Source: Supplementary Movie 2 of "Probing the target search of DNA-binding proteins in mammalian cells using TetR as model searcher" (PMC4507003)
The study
The authors use the bacterial repressor TetR as a model DNA-binding protein and follow it in the nuclei of living human osteosarcoma cells (U2OS). The U2OS 2-6-3 line carries, at one place in the genome, an array of about 200 inserts, each with 256 lacO and 96 tetO sites. TetR recognises tetO; LacI recognises lacO.

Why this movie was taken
It is a functional test of labelled TetR in living cells treated with doxycycline (Dox, 2.5 µg/ml), a small molecule that regulates TetR. Part A: purified TetR-Atto647N (red label), microinjected into the nucleus, with NLS-LacI-YFP (green label) marking the array; panels are DIC, LacI, TetR and merge. Part B: a cell expressing TetR-GFP, with a phase image beside the fluorescence; it is probably the same cell line. White arrowheads point to the array. "Dox induction" is printed in part B. Frame interval and scale bar length are not stated in the material available.

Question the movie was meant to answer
How does the TetR signal at the array, and elsewhere in the cell, behave when Dox is added, and over what time?

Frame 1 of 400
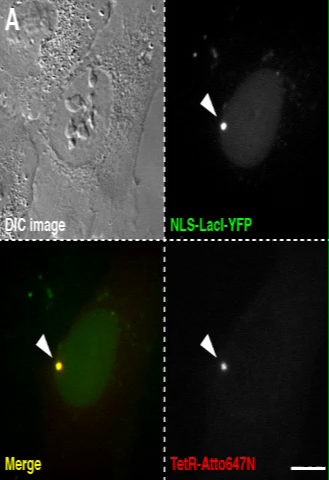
In this U2OS nucleus, TetR is held on its operators, so Dox has either not been added or not yet acted. Injected TetR-Atto647N gathers into one compact spot that coincides with the NLS-LacI-YFP spot at the nuclear edge: the two repressors occupy the same array. With about 200 inserts of 96 tetO sites each, the locus offers roughly 19,000 TetR sites, enough to concentrate the protein far above its surroundings.

LacI also fills the nucleoplasm faintly, an unbound or nonspecifically bound pool that its NLS keeps in the nucleus. The remaining TetR forms only a dim haze, about as bright in the cytoplasm as in the nucleus, so the nuclear border hardly shows; possibly some leaked during injection or passed through nuclear pores, since a labelled dimer of roughly 50 kDa lies within the soft 40-60 kDa limit often cited for unaided passage [PMC9437005]. The cell looks intact in DIC, spread flat with prominent nucleoli.

From other work, TetR binds tetO as a dimer, and Dox entering its core shifts the two DNA-reading heads so that they no longer fit the operator, cutting affinity by orders of magnitude. The experiment asks whether dye-labelled TetR still obeys this switch in a living nucleus. LacI reads a different operator and does not respond to Dox, so its spot fixes where the array lies whatever TetR does.

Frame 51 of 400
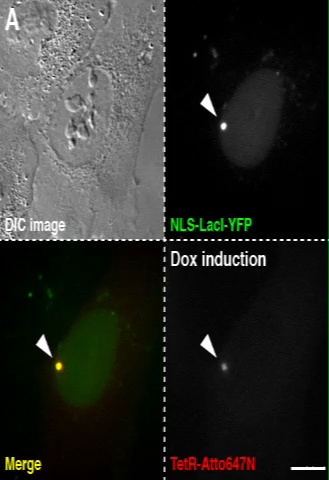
TetR is letting go of the array and beginning to fill the nucleoplasm. Before "Dox induction" appears at frame 31 its spot holds steady to within a few percent, so imaging alone does not strip or bleach it. As the label appears the spot softens slightly, losing peak brightness but little total signal, which is probably a small focus change. After about ten frames with little further loss the real decline starts, and by the end of the interval about 60% of the original excess over the surroundings remains, compact and in place.

The nuclear haze rises a little while the cytoplasmic haze does not, which favours release into the nucleoplasm over bleaching. The decline steepens as it goes. Probably Dox is still crossing the membranes and filling TetR's binding pockets, so the array holds a shrinking share of drug-free dimers. Among so many neighbouring operators, a dimer that comes off without Dox can quickly rebind; one carrying Dox mostly cannot, so escape should speed up as the drug accumulates.

The LacI, DIC and merge panels are still images. They locate the array but cannot rule out focus drift; the opposite trends of nucleus and cytoplasm argue against it more strongly than the spot's compact shape.

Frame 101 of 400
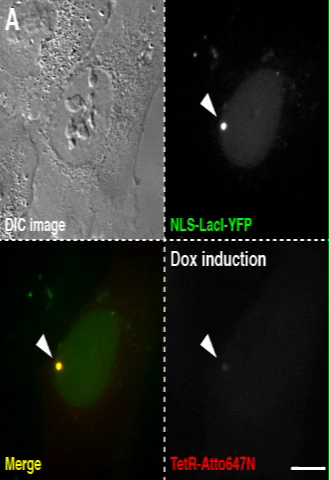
TetR has now left most of the array and spread into the nucleoplasm around it. Its spot falls from about 60% to 15% of its original excess, most of it in the first half of this interval, leaving a faint, compact remnant at the same place. After the slow start and steepening before, the loss now follows a single decay with a constant of about 15 frames and then tails off, as expected when Dox has loaded most dimers and a finite bound pool empties.

The released protein is visible: the haze inside the nucleus becomes brighter while the cytoplasm dims slightly, so a nucleus that began about level with the cytoplasm now stands roughly 20-25% above it. Allowing for the cytoplasm's slow dimming, this gain is about the size of the array's loss, if the display is linear. TetR therefore probably diffuses through the nucleus faster than it can leave through the pores. Bleaching of array-bound dye would not raise the nucleoplasm, so it is unlikely to be the main cause of the loss.

The remnant may be dimers still lacking Dox, which keep rebinding among the many free operators, or Dox-loaded TetR with weak leftover affinity for DNA. The frames cannot separate these.

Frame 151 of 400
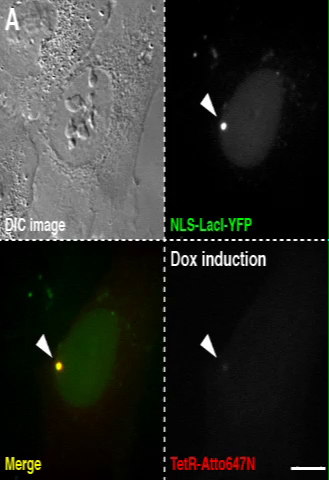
Release of TetR has nearly stalled: the array keeps a small, compact residue that fades only slightly over this interval and is barely distinguishable from steady in its second half. The haze in nucleus and cytoplasm dims slightly and in step, probably modest bleaching, while the nucleus keeps its margin over the cytoplasm. The released TetR is therefore not visibly draining out of the nucleus on this timescale, and any TetR still leaving the array is too little to register.

This slow tail refines my last note. A single bound pool emptying at a constant rate should have kept losing a similar fraction of what remained, but here the fractional loss has dropped. The residue therefore probably behaves differently from the TetR that left first. Dox-loaded dimers with weak leftover affinity could hover at a low balance among thousands of operators, or a minority of the injected protein may respond poorly to Dox. Drug-free dimers simply waiting for Dox now seem less likely, though slow drug entry could still sustain some. The near-plateau also argues further against steady bleaching as the main cause of the earlier loss.

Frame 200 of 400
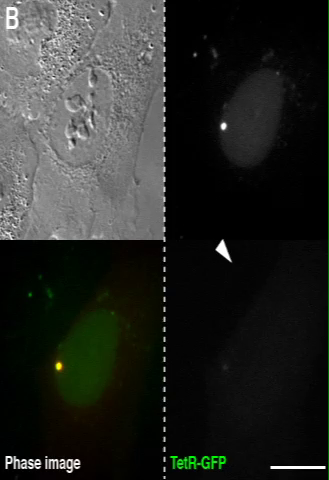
TetR at the array has settled into a near-steady state: the faint, compact residue persists through this interval with no loss I can separate from flicker, and the haze across nucleus and cytoplasm is unchanged. By the end of this recording, Dox has stripped the operators of most of their TetR but not quite all. A residue this stable fits a low balance of binding and unbinding, or a minority of injected protein that does not respond to Dox, better than drug-free dimers still waiting for the drug. It could also include a little background signal at the locus.

The current frame still shows the injected cell, although the part B labels are already laid over it, so the remaining spot is TetR-Atto647N and not TetR-GFP. A cell that makes its own TetR-GFP should help test whether injection or dye coupling explains the incomplete release.

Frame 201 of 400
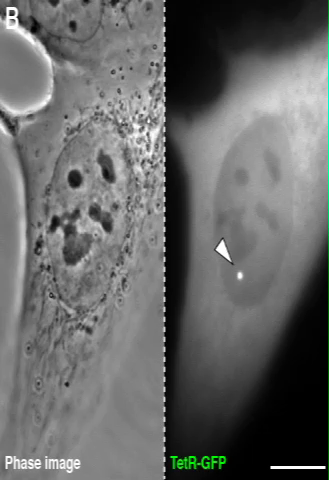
This is a different cell, one that makes its own TetR-GFP, so the bright spot is not TetR returning to the injected cell's array. Here TetR-GFP holds the tetO array as one compact spot inside the nucleus, and no "Dox induction" label has appeared, so this is probably the drug-free state. GFP fusion therefore leaves operator binding intact.

A large unbound pool fills the cytoplasm and, more weakly, the nucleus. TetR-GFP is translated in the cytoplasm, and its dimer, about 100 kDa, should pass nuclear pores slowly unless it carries an NLS; cell thickness may add to the difference. The phase-dark nucleoli are also poor in TetR-GFP, as expected if their dense interior limits entry. Their visibility shows that much of the nuclear signal is truly nucleoplasmic.

With so much free protein, Dox must occupy many more dimers here, and any TetR leaving the array should barely change the surrounding pool.

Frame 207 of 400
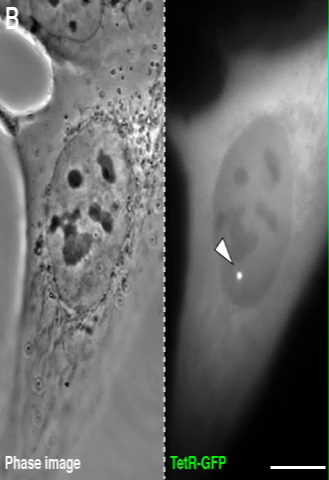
TetR-GFP stays on the array in what looks like a drug-free steady state: its spot remains compact and bright beside the nucleoli, with no loss I can separate from flicker, and "Dox induction" has still not appeared. The contrast between cytoplasm, nucleoplasm and nucleoli also holds, so there is no visible net movement of TetR-GFP between these compartments.

A steady spot does not mean that the same dimers stay bound. Individual TetR-GFP molecules probably leave and are replaced from the large free pool, or rebind at neighbouring operators, and that exchange is invisible when all of them carry the same label. This short stretch gives a baseline: imaging alone has not measurably emptied or bleached the array, though the spot may be near display saturation, which could hide a small loss. The phase panel appears to be a still, so it locates the nucleus and nucleoli but cannot report the cell's condition over time.

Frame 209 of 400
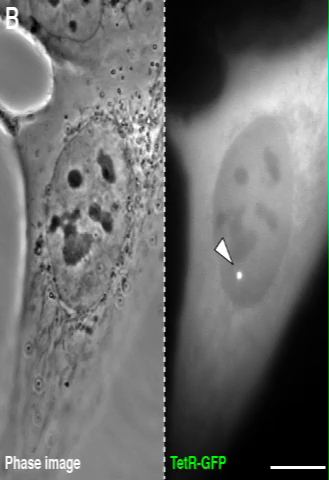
TetR-GFP still occupies the array as before: the spot beside the nucleoli stays compact, bright and in place, and "Dox induction" has not appeared, so the drug-free baseline simply continues.

The cytoplasm and nucleus look slightly brighter together. The array shows no matching loss, and the nuclear border and TetR-GFP-poor nucleoli keep their contrast, so this is not TetR-GFP released from operators or moving between compartments. It is probably a fluctuation in illumination or focus, because new synthesis would be unlikely to lift both compartments in step when the dimer crosses nuclear pores slowly. A shift of this size sets a limit for what follows: small changes in the free pool cannot be read as release, and the array's brightness relative to the surrounding nucleoplasm will be the more reliable measure of operator occupancy once Dox acts.

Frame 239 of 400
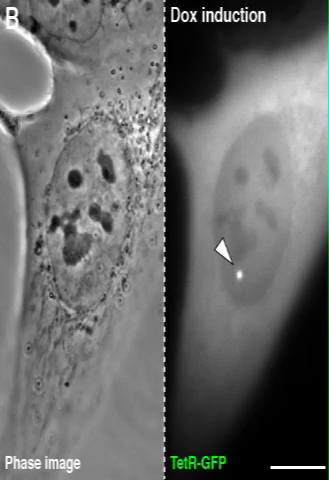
Dox has now been added, according to the label that appears at frame 231, late in this interval, but TetR-GFP still occupies the array. Its spot stays compact and far brighter than the nucleoplasm, and its size does not change. The spot's core is clipped at the top of the display, however, so a modest early loss could be hidden.

The free pool dims gradually, by roughly 6-8% in cytoplasm and nucleus alike, starting well before the label. It is therefore not a response to Dox; modest bleaching or relaxation of the illumination after the earlier brightening is likelier. The cytoplasm-to-nucleus contrast persists, with no visible redistribution.

A lag is plausible. Dox at 2.5 µg/ml is about 5 µM, and the medium holds far more drug than the cell can bind, so the limit is probably the rate of entry. Each TetR dimer has two Dox pockets, and the abundant free TetR-GFP probably captures much of the first drug to enter. Until that pool is largely loaded, drug-free dimers can replace those leaving the operators. The injected cell, with far less obvious free TetR, also kept most of its spot for about ten frames after its label, so buffering is not needed to explain a lag.

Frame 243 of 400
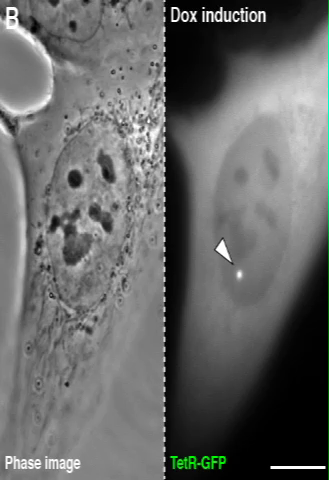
TetR-GFP still holds the array in these first frames after the "Dox induction" label, but release may just be starting. The spot stays compact and far brighter than the nucleoplasm, yet it dips by a few percent relative to the nucleoplasm and less of its core is clipped at the top of the display. A loss this small is close to flicker, and the clipping could hide part of a larger one. The free pool dims by about 3% in cytoplasm and nucleus together, so the cytoplasm remains brighter than the nucleus and the nucleoli remain poor in TetR-GFP.

The interval is only four frames, so it fits a lag but cannot show its cause. Dox may still be entering the cell, free TetR-GFP may be capturing what has entered, or the label may simply precede the drug's arrival at this cell. The unchanged distribution of the free pool does not tell us how much of it carries Dox, because drug binding need not alter GFP brightness or location.

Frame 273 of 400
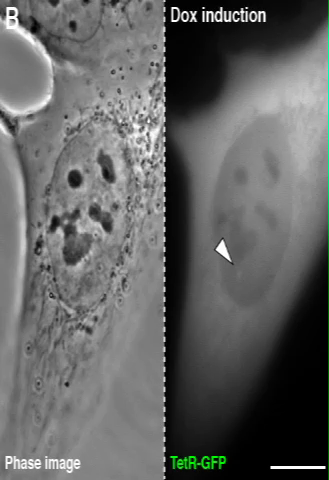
TetR-GFP has now let go of almost the whole array. After a few more frames with a gentle decline, its spot drops steeply, from about 90% to 10% of its excess over the nucleoplasm in roughly a dozen frames near the middle of the interval, and ends as a trace about a tenth brighter than its surroundings. The spot fades in place without spreading, while the nucleoli and nuclear border stay distinct, so focus drift or array unfolding is unlikely. General bleaching also fails, since the surrounding pool dims by only about a tenth, in nucleus and cytoplasm alike.

That large free pool makes the emptying informative: drug-free dimers would refill vacated operators, so most of the nuclear TetR-GFP, not just the bound fraction, has probably taken up Dox. It also explains why no rise in the nucleoplasm is seen here, unlike in the injected cell: the amount released is tiny beside what is already there.

A lag followed by steep loss fits the buffering I proposed, but the injected cell also lagged and then accelerated with far less obvious free TetR, so slow drug arrival could account for both. The bright background here could hide a remnant like the injected cell's, and unknown frame intervals prevent comparing speeds.

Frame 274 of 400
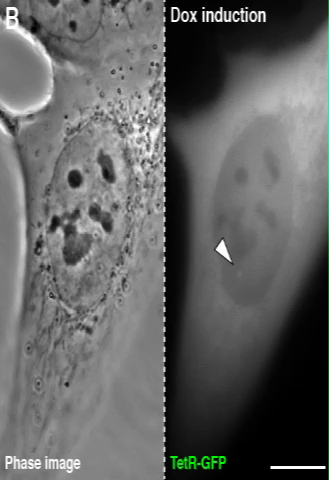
TetR-GFP remains almost entirely off the array, with no further release visible over this single frame. A tiny, compact trace persists at the locus and looks marginally crisper than before, but the difference is within flicker and is not evidence of rebinding. The free pool is also unchanged: the cytoplasm stays brighter than the nucleus, and the nucleoli stay poor in TetR-GFP.

The trace probably reflects a few dimers still on the operators, either drug-free or Dox-loaded with weak leftover affinity; one frame cannot tell which. Because a small remnant can be seen here too, my hint that the injected cell's residue came from injection or labelling should be weakened: some incomplete release may be common to both forms of TetR. Whether this trace fades or holds steady will help separate late release from a low binding balance.

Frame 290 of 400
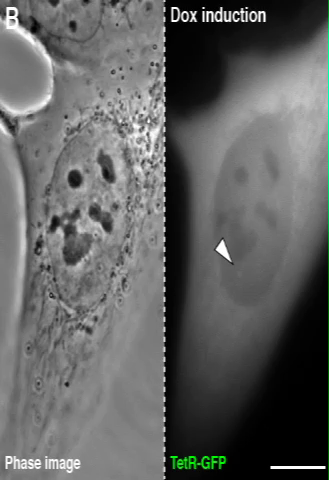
TetR-GFP is all but gone from the array, and the last trace at the locus looks slightly fainter by the end of this interval, though it is so close to the nucleoplasm that part of this could be flicker. If the fading is real, it fits a few late dimers still leaving as Dox loading nears completion. It does not exclude a low balance of Dox-loaded TetR-GFP binding weakly and leaving again.

The operators are not being visibly refilled, although TetR-GFP remains abundant in the surrounding nucleoplasm. This supports the view that Dox keeps most of the nuclear pool unable to bind, rather than having merely displaced the dimers that were bound at first. The free pool shows no clear change: the cytoplasm stays brighter than the nucleus and the nucleoli stay poor in TetR-GFP. Dox therefore changes operator binding here without visibly moving TetR-GFP between compartments.

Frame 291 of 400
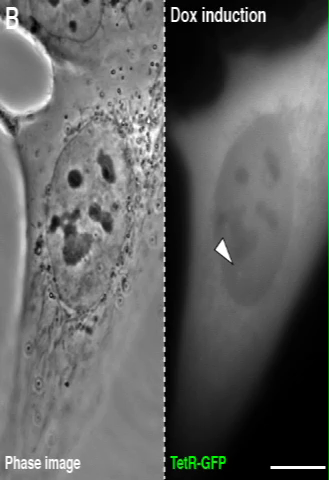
TetR-GFP stays off the array, with no further release or rebinding that I can detect over this single frame. At the locus, only the faintest speck can still be told from the nucleoplasm, too close to flicker to say whether the slow fading I suspected is continuing. The free pool also keeps its pattern, with the cytoplasm brighter than the nucleus and the nucleoli poor in TetR-GFP; the slight differences in texture across the cell are no larger than those between earlier neighbouring frames.

Nothing here changes the reading that Dox has probably loaded most of the nuclear TetR-GFP, leaving the operators largely empty amid plentiful repressor. One frame cannot distinguish the last departures from a very low binding balance, and a speck this faint could also be partly uneven nucleoplasmic background.

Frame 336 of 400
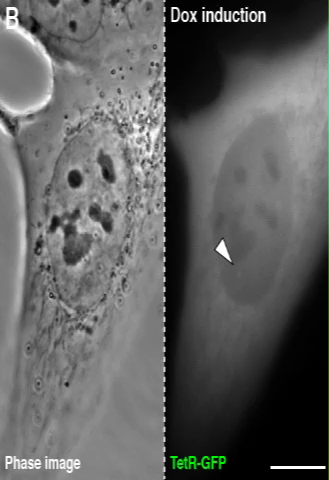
TetR-GFP stays off the array throughout this longer interval, so the Dox-induced state is stable on this timescale. A tiny speck remains at the locus, only some 6-8% brighter than its surroundings but more than other spots in the nucleoplasm, and at most slightly fainter by the end. This tilts the reading from late departures toward a very low binding balance, though a little local background is possible. With plentiful TetR-GFP still in the nucleoplasm, the lack of refilling means that Dox keeps most of it unable to hold tetO.

The free pool keeps its distribution: the cytoplasm stays brighter than the nucleus, and the nucleoli remain poor in TetR-GFP. Both compartments dim slightly together, interrupted by one sudden brightening of about a tenth that relaxes within a few frames, too fast and too even for synthesis or transport and so probably illumination. Fine darker streaks and patches in the cytoplasm become clearer toward the end, probably organelles or vesicles that exclude the soluble protein. They may move or come into focus; nothing links them to Dox.

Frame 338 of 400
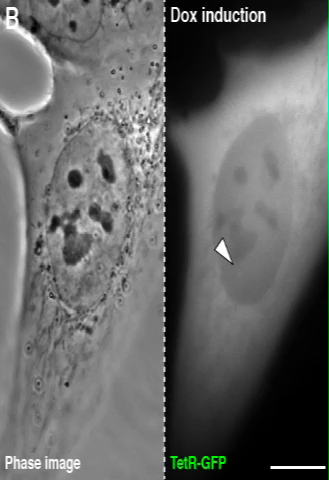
TetR-GFP stays off the array, and its distribution through the cell does not change. Cytoplasm and nucleus brighten by a third or more for one frame and then partly fall back, while the nuclear border and the TetR-GFP-poor nucleoli stay in place. Neither new synthesis nor transport of TetR-GFP could lift both compartments and reverse so quickly, and the space outside the cell stays dark, so this is almost certainly a fluctuation in illumination or exposure.

The brightening still carries some information: the faint speck at the locus brightens in proportion with the pool and keeps the same contrast, about 6% above its surroundings. No late departure or rebinding is visible. The operators can hold only a very small excess of TetR-GFP over the nucleoplasm, consistent with Dox keeping nearly all of the plentiful nuclear TetR-GFP from holding tetO.

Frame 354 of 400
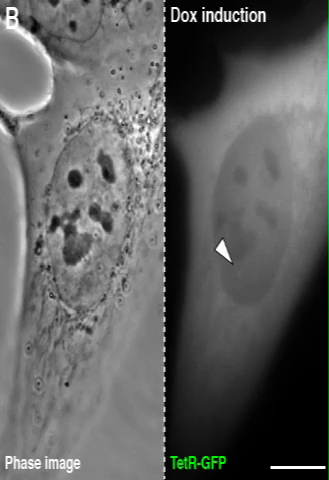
TetR-GFP stays off the array, so Dox continues to hold the repressor in a state that cannot keep tetO. The speck at the locus persists at about the same faint contrast, roughly 6-7% above its surroundings, with no sign of rebinding or further loss. A very low binding balance or local background remains possible.

Cytoplasm and nucleus dim together over the first few frames, completing the fall from the brightening, and then flicker together: a brief dip, a brief rebound of about a tenth above the neighbouring frames, and a return to near the level before the brightening. Up-and-down changes shared by both compartments fit unsteady illumination or exposure, not TetR-GFP breakdown, synthesis or progressive bleaching. The cytoplasm stays brighter than the nucleus and the nucleoli stay poor in TetR-GFP, so no net transport is visible. Faint cytoplasmic patches beside the nucleus shift slightly in clarity, probably organelles moving or passing through focus around the soluble pool.

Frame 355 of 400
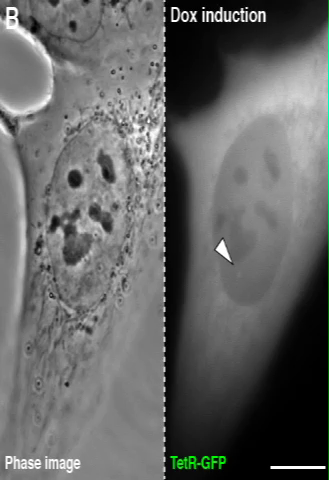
TetR-GFP stays off the array, with Dox still keeping the plentiful nuclear pool from holding tetO. Cytoplasm and nucleus brighten by nearly a fifth within this single frame, while the cytoplasm stays brighter than the nucleus and the nucleoli remain poor in TetR-GFP. Synthesis, or import through nuclear pores, could not lift both compartments in one step, so this is probably another illumination or exposure fluctuation. Its recurrence also argues that the previous dimming was not loss of TetR-GFP by breakdown or lasting bleaching.

The nuclear border and nucleoli look slightly crisper too, and the faint speck at the array is a little easier to see. Because this happens as the whole image brightens and sharpens, it is better read as improved visibility than as rebinding. The speck still fits the very low binding balance or local background I proposed.

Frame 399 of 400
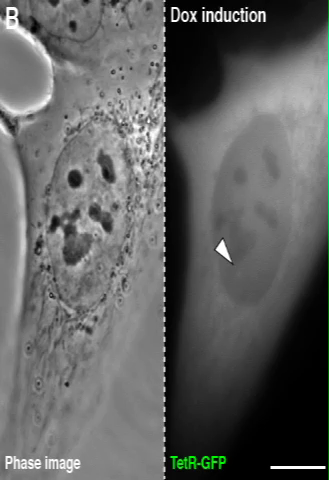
TetR-GFP stays off the array to the end of the recording, so Dox keeps the operators essentially empty although repressor remains plentiful around them. The barely visible speck persists at the locus at unchanged contrast, with no sign of refilling. It still fits a very low binding balance or local background, and the movie cannot separate these.

Cytoplasm and nucleus dim together by a little over a tenth, with brief flickers, while the cytoplasm stays brighter than the nucleus and the nucleoli stay poor in TetR-GFP. Loss in step from both compartments is not net transport. The signal ends close to its level before the last brightening, so most of this dimming is probably that fluctuation relaxing, with room for modest bleaching. Cytoplasmic patches beside the nucleus change shape, probably organelles moving through the soluble pool.

Overall, both the injected dye-labelled and the cell-made TetR bind the array and largely leave it once Dox acts, so both labels preserve the switch. The frames carry no clock; the authors' supplement reports release with a decay constant of about 15 seconds for the injected protein and close agreement for TetR-GFP.

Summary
TetR dimers concentrate on the array's thousands of tetO operators. From other work, inducer binding favours a TetR shape that releases the operator [PMC11152574]. In the injected cell, TetR-Atto647N coincides with LacI at the array (frame 1) and holds steady until the Dox label (frame 31). After about ten frames the spot falls with growing speed, to about 60% of its excess by frame 51 and 15% by frame 101, then levels off at a residue of about a tenth that persists to frame 200. As it empties, the nucleoplasm brightens while the cytoplasm dims, so released TetR spreads through the nucleus and largely stays there.

A second cell starts at frame 201, with TetR-GFP on its array and abundant free protein around it. The Dox label appears at frame 231; the spot is still bright at frame 243, then drops from about 90% to 10% between frames 249 and 261. A speck a few percent above the nucleoplasm remains to frame 399. Vacated operators are not refilled despite plentiful nuclear repressor, so most of that pool has probably bound Dox. The cytoplasm stays brighter than the nucleus throughout.

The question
TetR largely leaves the array after Dox in both cells (frames 42–101 and 243–273), and the loss lasts to the end of each recording. Elsewhere, the injected cell's nucleus rises from about level with its cytoplasm (frames 1–30) to roughly 20–25% above it by frame 101 and holds there to frame 200. Within the limits of the display, the gain is about the size of the array's loss. TetR-GFP shows no such shift (frames 201, 336, 399), as expected when the released amount is tiny beside the free pool; its whole-cell changes are shared dimming and brief flickers, such as frames 337 and 355.

On time, the frames carry no clock. The injected cell's main decline has a constant of about 15 frames. The authors' supplement reports about 15 seconds, with 16 ± 2 s in one example, so frames would be about one second apart in the injected part if that example is this recording. They report close agreement for TetR-GFP, whose interval here is unknown.

There is one cell per label and no untreated control or washout, and the LacI, DIC and phase panels are still images, so reversibility is untested and focus is only indirectly controlled. The flat spot before Dox and the rise in the nucleoplasm argue against bleaching. In the paper's Supplementary Movie 8, Dox makes RevTetR-GFP gather into spots, so Dox does not simply dim GFP or destroy the array.

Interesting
1. Both cells keep most of their spot for roughly 10–15 frames after the Dox label, then lose it at growing speed. Free TetR could be soaking up the first Dox to enter, but the injected cell has far less obvious free TetR, so slow drug arrival may suffice. Confidence in the buffering idea is low; clipping of the TetR-GFP spot also hides early loss. Varying TetR-GFP expression and Dox dose with timed imaging would test it: buffering predicts longer lags with more TetR or less Dox.

2. Both arrays keep a small residue, about a tenth of the starting excess in the injected cell and a few percent above the nucleoplasm in the TetR-GFP cell. I am fairly confident that it persists, but not of its cause: weak binding by Dox-loaded TetR, a Dox-insensitive minority or local background. Photobleaching the spot would show whether the residue exchanges; higher Dox and a DNA-binding mutant would separate the rest.

3. Released TetR-Atto647N stays in the nucleus for the rest of its recording, and TetR-GFP stays brighter in the cytoplasm. Slow pore passage could explain both, since unaided transit slows gradually with size [PMC9437005]; nonspecific DNA binding could also hold TetR in the nucleus. Confidence is moderate for the patterns, low for the cause, since cell thickness and focus contribute. Confocal imaging beside free GFP, bleaching of the nucleus, and an NLS version would test it.

